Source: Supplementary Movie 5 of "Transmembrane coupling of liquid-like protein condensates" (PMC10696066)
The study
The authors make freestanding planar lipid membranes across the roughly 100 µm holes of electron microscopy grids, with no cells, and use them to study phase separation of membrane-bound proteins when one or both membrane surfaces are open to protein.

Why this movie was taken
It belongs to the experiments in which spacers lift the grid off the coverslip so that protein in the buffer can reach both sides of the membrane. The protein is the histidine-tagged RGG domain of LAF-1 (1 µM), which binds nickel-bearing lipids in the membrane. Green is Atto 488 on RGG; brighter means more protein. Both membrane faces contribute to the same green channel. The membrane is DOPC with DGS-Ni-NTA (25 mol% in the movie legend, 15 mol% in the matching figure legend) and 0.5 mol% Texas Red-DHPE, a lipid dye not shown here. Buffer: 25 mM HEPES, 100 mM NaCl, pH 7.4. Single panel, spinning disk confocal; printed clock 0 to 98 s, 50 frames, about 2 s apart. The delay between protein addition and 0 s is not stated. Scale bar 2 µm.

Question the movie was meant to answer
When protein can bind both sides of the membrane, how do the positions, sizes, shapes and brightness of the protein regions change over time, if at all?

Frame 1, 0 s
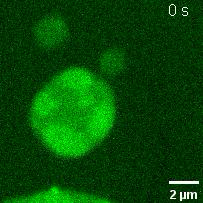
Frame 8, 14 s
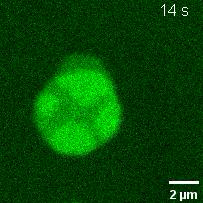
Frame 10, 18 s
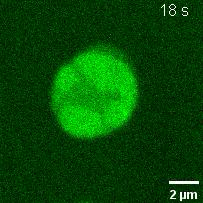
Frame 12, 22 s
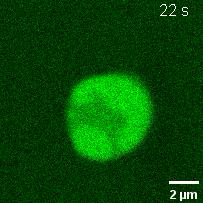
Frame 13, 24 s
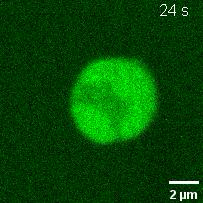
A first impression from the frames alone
Corners, flats and dents where overlap meets single-face protein resemble a two-dimensional liquid lens and may let coupling strength be read from the outline. Seen: the outline is polygonal or notched where dim gaps reach the rim, flat beside the pocket, and outward at the small rim spot. It rounds up once those regions become overlap. Inference: if unmatched area costs energy, the unmatched edge is pulled inward, so its curvature should reflect coupling energy per area relative to edge tension. Three edge types meet at each corner, so the angles should also report whether a joint edge costs less than two separate edges. A single-layer fluid at rest should be round, and these flats last tens of seconds, although captures relax in about 6-8 s.

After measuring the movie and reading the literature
Notches at some meeting points of two layers
In one protein patch on a bare membrane, the rim is dented inward at some, but not all, of the places where the edge of protein on the other face meets it; the proposed flattening of one-face rim is not seen, and slow rounding, which the paper itself reports for two-sided patches, may explain the rest.

First, what could not be shown. No control with overlapping but uncoupled edges exists here, both faces share one colour, and the domain was not shown to be at rest. The junction test failed in a second domain and in the last frames. The claim is therefore limited to one domain.

The movie shows a protein-rich domain, about 2.9 µm in radius, with domains on the other face. Overlap is bright; the remaining pocket and slits are dim. The first reader proposed that one-face rim is pulled inward by a coupling energy readable from its curvature.

That flattening is not seen. With the edge set at half the local brightness, scaled curvature is 0.995 on unmatched and 0.991 on matched rim. A fixed cut makes unmatched rim look flatter by 0.12, and a blurred round disc gives the same false difference. Mild flattening stays open; late pocket rim is more convex, 1.25-1.51.

Notches at junctions are partly confirmed. In frames 13-31 junction curvature is 0.61 against 1.03 on matched rim, below every rotated or mirrored contour. By site, the upper pocket end turns inward 13.9 degrees in 19 of 19 frames and the slit near 60-90 degrees 13.6 degrees in 11 of 11. A third site is intermediate, 8 of 11; the lower pocket end is weak, 14 of 19 at 4.3 degrees, and the site near 160 degrees is absent, 5 of 11. The slit of a second domain is inward in 1 of 15 frames, though that arc is short. In frames 38-50 the preset mask shows no deficit. Two-thirds of sharp minima, 42 of 63, lie away from junctions.

Movie 4 gives weak support: settled frames 8-11, junction 0.67, p = 0.04, one domain, mostly from sites other than the captured lens.

The cause is untested. A lens-like pull by the opposite-face edge, needing a shared edge cheaper than two, is my leading inference at 45%. Unfinished relaxation is nearly as likely, 40%. The paper's Fig. 5d shows that coupled regions round up more slowly than uncoupled ones, so flats lasting tens of seconds are expected; elongation here persists beyond 14 s.

The paper plots slow rounding but not junction shape. The nearest other paper opened uses out-of-plane droplet contact angles for registration energy. What may be new is the in-plane notch alone. The test is many settled domains with a different colour on each face, compared with uncoupled overlaps.

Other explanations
Unfinished relaxation, ~40%, close to the leading reading and likely the main cause of the overall polygon and elongation. The paper's Fig. 5b-d measures slower rounding for coupled than uncoupled regions, with aspect ratio still falling at about 20-40 s; this removes the first reader's argument that flats lasting tens of seconds need a static force. It fits mode-2 memory beyond 14 s and matched-rim flats. Slits are also leftovers of merging domains, so a notch there may be a healing neck. It explains less well the notch that moves with the upper pocket end. 
Chance or thermal edge fluctuation: ~10%; matched-only sites sd 8.3 deg. 
Brightness-threshold artefact: explains the apparent flattening (~90% for that part), ~5% for the notches. 
Rim spot distorting the late pocket: cannot be separated.

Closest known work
Nearest opened: PMC10696066 (source), which plots slow rounding of coupled regions; new beyond it would be only the junction notches. PMC11140749 (opened): droplet interface bilayers, contact angle used to estimate mismatch energy of unregistered lipid domains; same logic, but out-of-plane droplet angle and no in-plane junction. PMC7198703 (opened): review reporting Blosser 2015, coupling of micrometre lipid domains measured by shear; different method and supported bilayers. PMC4675890 (Blosser 2015): not in the open collection, not read. PMC7115998 (opened): freestanding bilayer, registration by line tension and undulations; no junction shapes in passages read. PMC10257014 (opened): asymmetric domains in hemifused vesicles; no junction angles in passages read. PMC7058020 (abstract only): leaflet domain edges offset by ~3 nm in theory.

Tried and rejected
Fixed-threshold contours (brightness bias). First contour pass failed in frames 6-7, where a captured domain touches; capture frames excluded from the pooled test. Pooled unmatched curvature: no effect. Junction mask frames 38-50: no deficit; aligned profile post hoc. Second domain: no notch. Slit near 160 deg: no notch. Shallow 3 px simulated pockets do give false junction values of 0.26-0.68 just inside the pocket end, so late small pockets are unsafe. Movie 3 as one-face control: unsuitable. Coupling energy from curvature: rejected. Not done: two-layer model fit, per-face colour test, uncoupled-overlap control (no such movie).

